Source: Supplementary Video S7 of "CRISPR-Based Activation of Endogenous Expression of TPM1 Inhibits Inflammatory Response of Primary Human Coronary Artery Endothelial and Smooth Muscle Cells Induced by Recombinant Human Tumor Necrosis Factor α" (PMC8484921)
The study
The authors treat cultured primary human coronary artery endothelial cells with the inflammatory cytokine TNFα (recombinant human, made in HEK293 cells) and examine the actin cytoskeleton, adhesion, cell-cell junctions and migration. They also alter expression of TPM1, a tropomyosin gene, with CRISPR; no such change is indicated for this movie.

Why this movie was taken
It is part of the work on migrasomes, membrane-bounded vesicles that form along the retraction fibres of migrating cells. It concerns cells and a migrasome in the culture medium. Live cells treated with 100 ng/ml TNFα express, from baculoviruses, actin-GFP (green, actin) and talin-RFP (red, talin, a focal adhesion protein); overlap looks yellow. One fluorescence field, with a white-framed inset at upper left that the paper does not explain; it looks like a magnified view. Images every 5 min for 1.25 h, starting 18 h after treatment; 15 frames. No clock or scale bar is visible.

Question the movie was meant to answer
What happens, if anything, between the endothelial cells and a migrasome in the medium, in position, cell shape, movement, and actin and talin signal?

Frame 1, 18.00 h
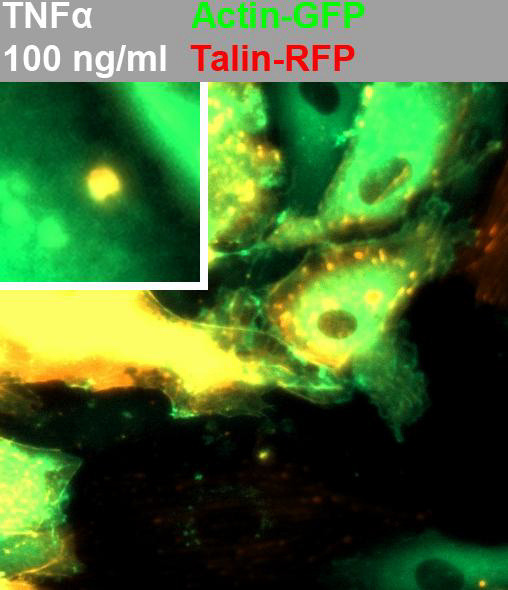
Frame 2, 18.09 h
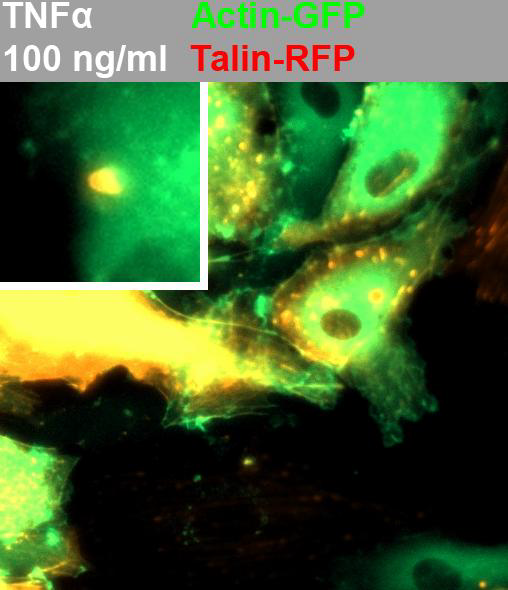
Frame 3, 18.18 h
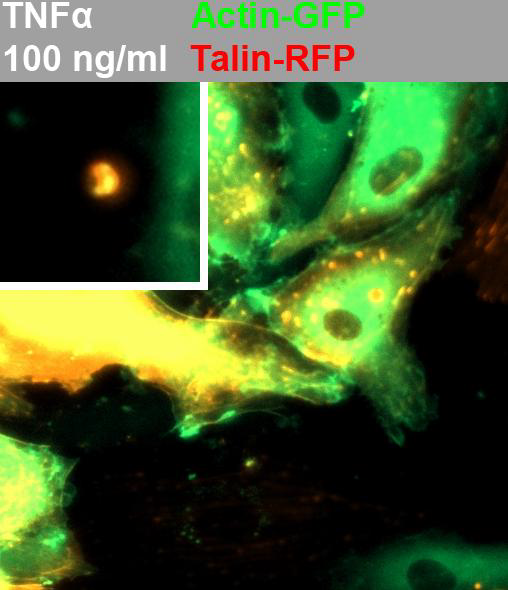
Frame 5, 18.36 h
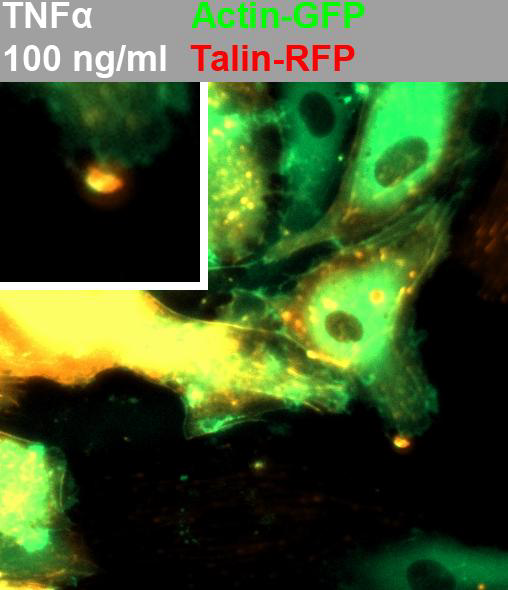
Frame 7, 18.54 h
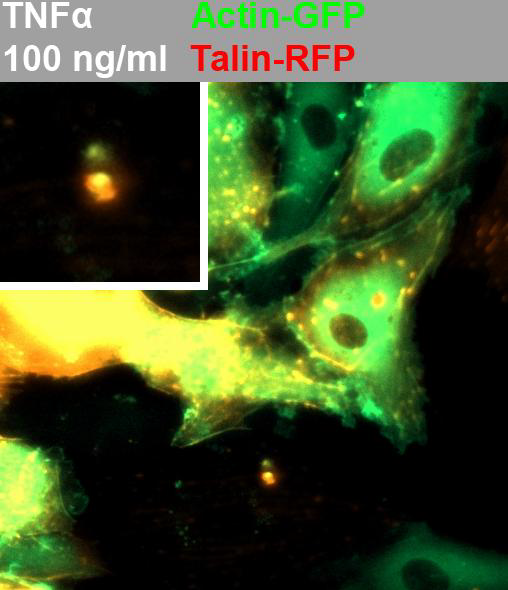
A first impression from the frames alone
A faint actin-only companion appears to travel with the migrasome candidate. Seen: a dim, talin-free actin patch lies near the candidate at 18.09, 18.18 and 18.27 h. At 18.36 h it is hidden or merged with the sheet. A similar patch again lies near the candidate at 18.45 h, well away from the central cell's sheet. The candidate crosses several nuclear lengths over this time, so if this is one object it moved along with it. Inference: the two could share a current, be linked by an unseen membrane strand, or be parts of one weakly expressing motile cell or cell fragment that carries the bright body as cargo. The last option would change how the whole movie is read. Identity across the hidden frame is not certain.

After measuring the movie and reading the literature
Faint "companion" is at least two different objects
A small actin-bright, talin-poor speck does lie near one drifting body in three early frames of one movie, but the patch near the body at 18.45 h was already in the gap before the body arrived and stayed after it left, so no single companion travels with it throughout.

The first reader proposed that a dim actin-only patch travels with the bright body the authors call a migrasome, as a tethered piece or part of a carrier cell. What cannot be tested comes first: there is no transmitted light or membrane dye, frames are 5 min apart, and there is one body in one movie.

The inset follows the body, which can make unlike objects seem to keep it company. It is the main field at about 2.35 times, centred on the body, so each feature has a field position.

In 3 frames (2-4) a small talin-poor speck is really there. In frame 3 it is isolated and seen in both views. In frame 2 it adjoins a cell fringe and in frame 4 the ruffling central cell.

The frame 6 link fails. That patch is at field (279,431). A patch is visible there or within about 12 px in 15 of 15 frames by eye, and by automatic detection in 7 of 15; 5 of the frames precede the body's arrival. It is not perfectly fixed: it was two lobes 4-10 px higher in frames 1-3, and later meets the advancing cell edge. Even so, it did not come with the body.

Travel in the early frames is ambiguous. From frame 2 to 3 the offset is similar, though frame 2 was placed by assuming a still cell edge. From frame 3 to 4 the body moves 85 px left and the speck, if one object, 42; the separation halves. In frame 6 a dot lies within 3 px of the frame 4 speck's place, 132 px from the body, which hints that the cell kept it; no dot is resolved in frames 5 or 7.

Measurements against me: my first chance estimate of 39% counted texture on cells. In cell-free surroundings it is 15-27%, and the right gap near the body's path is empty of isolated specks in most frames. Chance is therefore a weaker account, and I raise the probability of a short-lived real companion to 15%. A debris fragment sharing a current remains the simplest form of it. No strand shows in frame 3, but blacks are clipped and there was no positive control.

S5 and S6 show no travelling companion (0 of 2), a weak test because bodies there hardly move.

The paper describes floating migrasomes touching cells and no companion (Figures 3, 5, 7, 10, 11). The nearest other paper opened covers detachment and uptake only. One companion across frames 2-6 is not supported; a speck beside the body in 3 frames is seen, its nature and cause untested.

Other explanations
A. One small fragment drifting freely in the same current for 1-2 intervals (frames 2-3 or 2-4), then caught at the central cell. For: both move left, like size, empty gap otherwise. Against: speck moves half as far horizontally from frame 3 to 4. About 45%, compatible with the main explanation.
B. Unrelated specks at cell margins, chance proximity. For: frames 2 and 4 both adjoin cells. Against: isolation in frame 3 and rarity in the gap. About 30%.
C. Unlabelled strand linking speck and body. For: similar offset in frames 2-3. Against: frame 3 joining line 2.3 grey levels against 2.3 and 1.6 beside it. Clipped blacks make this insensitive, no known strand was used as a positive control, and frames 2 and 4 were uninformative. About 15%.
D. Weakly expressing motile cell or cytoplast carrying the body. Against: no outline around the body in frames 3, 4, 6; its supposed frame 6 part predates it. Not testable without transmitted light. About 5%.
E. Colour misregistration or compression. Against: green-red offset at most about 5 inset px; frame 3 speck in both views. About 2%.

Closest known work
Nearest: PMC8484921 (opened), the source: same movie, floating migrasome touching cells; does not mention the speck. PMC9023195 (opened in passages): review, migrasomes detach when retraction fibres break and are taken up by neighbours; same class of body, no actin-only companion in the passages read. PMC10093843 (opened in passages): 5-10 um vesicular bodies from melanoma enveloped by actin in brain endothelium; different source, no companion. PMC5674152 and PMC7339229, abstracts only: migrasome detachment; endothelial membrane blebbing under microtubule drugs. Left as new: only that a talin-poor speck lay near the body in 3 frames, once, of unknown nature; six searches found no such companion.

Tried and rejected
Inset registration in frames 12-15 matched poorly (0.51-0.77) and was not used. Tether profiles: frame 3 flat, frames 2 and 4 dominated by cell or halo; no positive control. Green-red offset as a motion cue: inconsistent. Base rate: a check gave no output; a check included on-cell texture, missed the frame 4 speck and overstated chance proximity; a check replaces it and finds the frame 3 and frame 4 specks, but detects the standing patch automatically in only 7 of 15 frames (it fails when the patch merges with the cell edge, and in frames 3-4). Physical size not fixed: no scale bar.

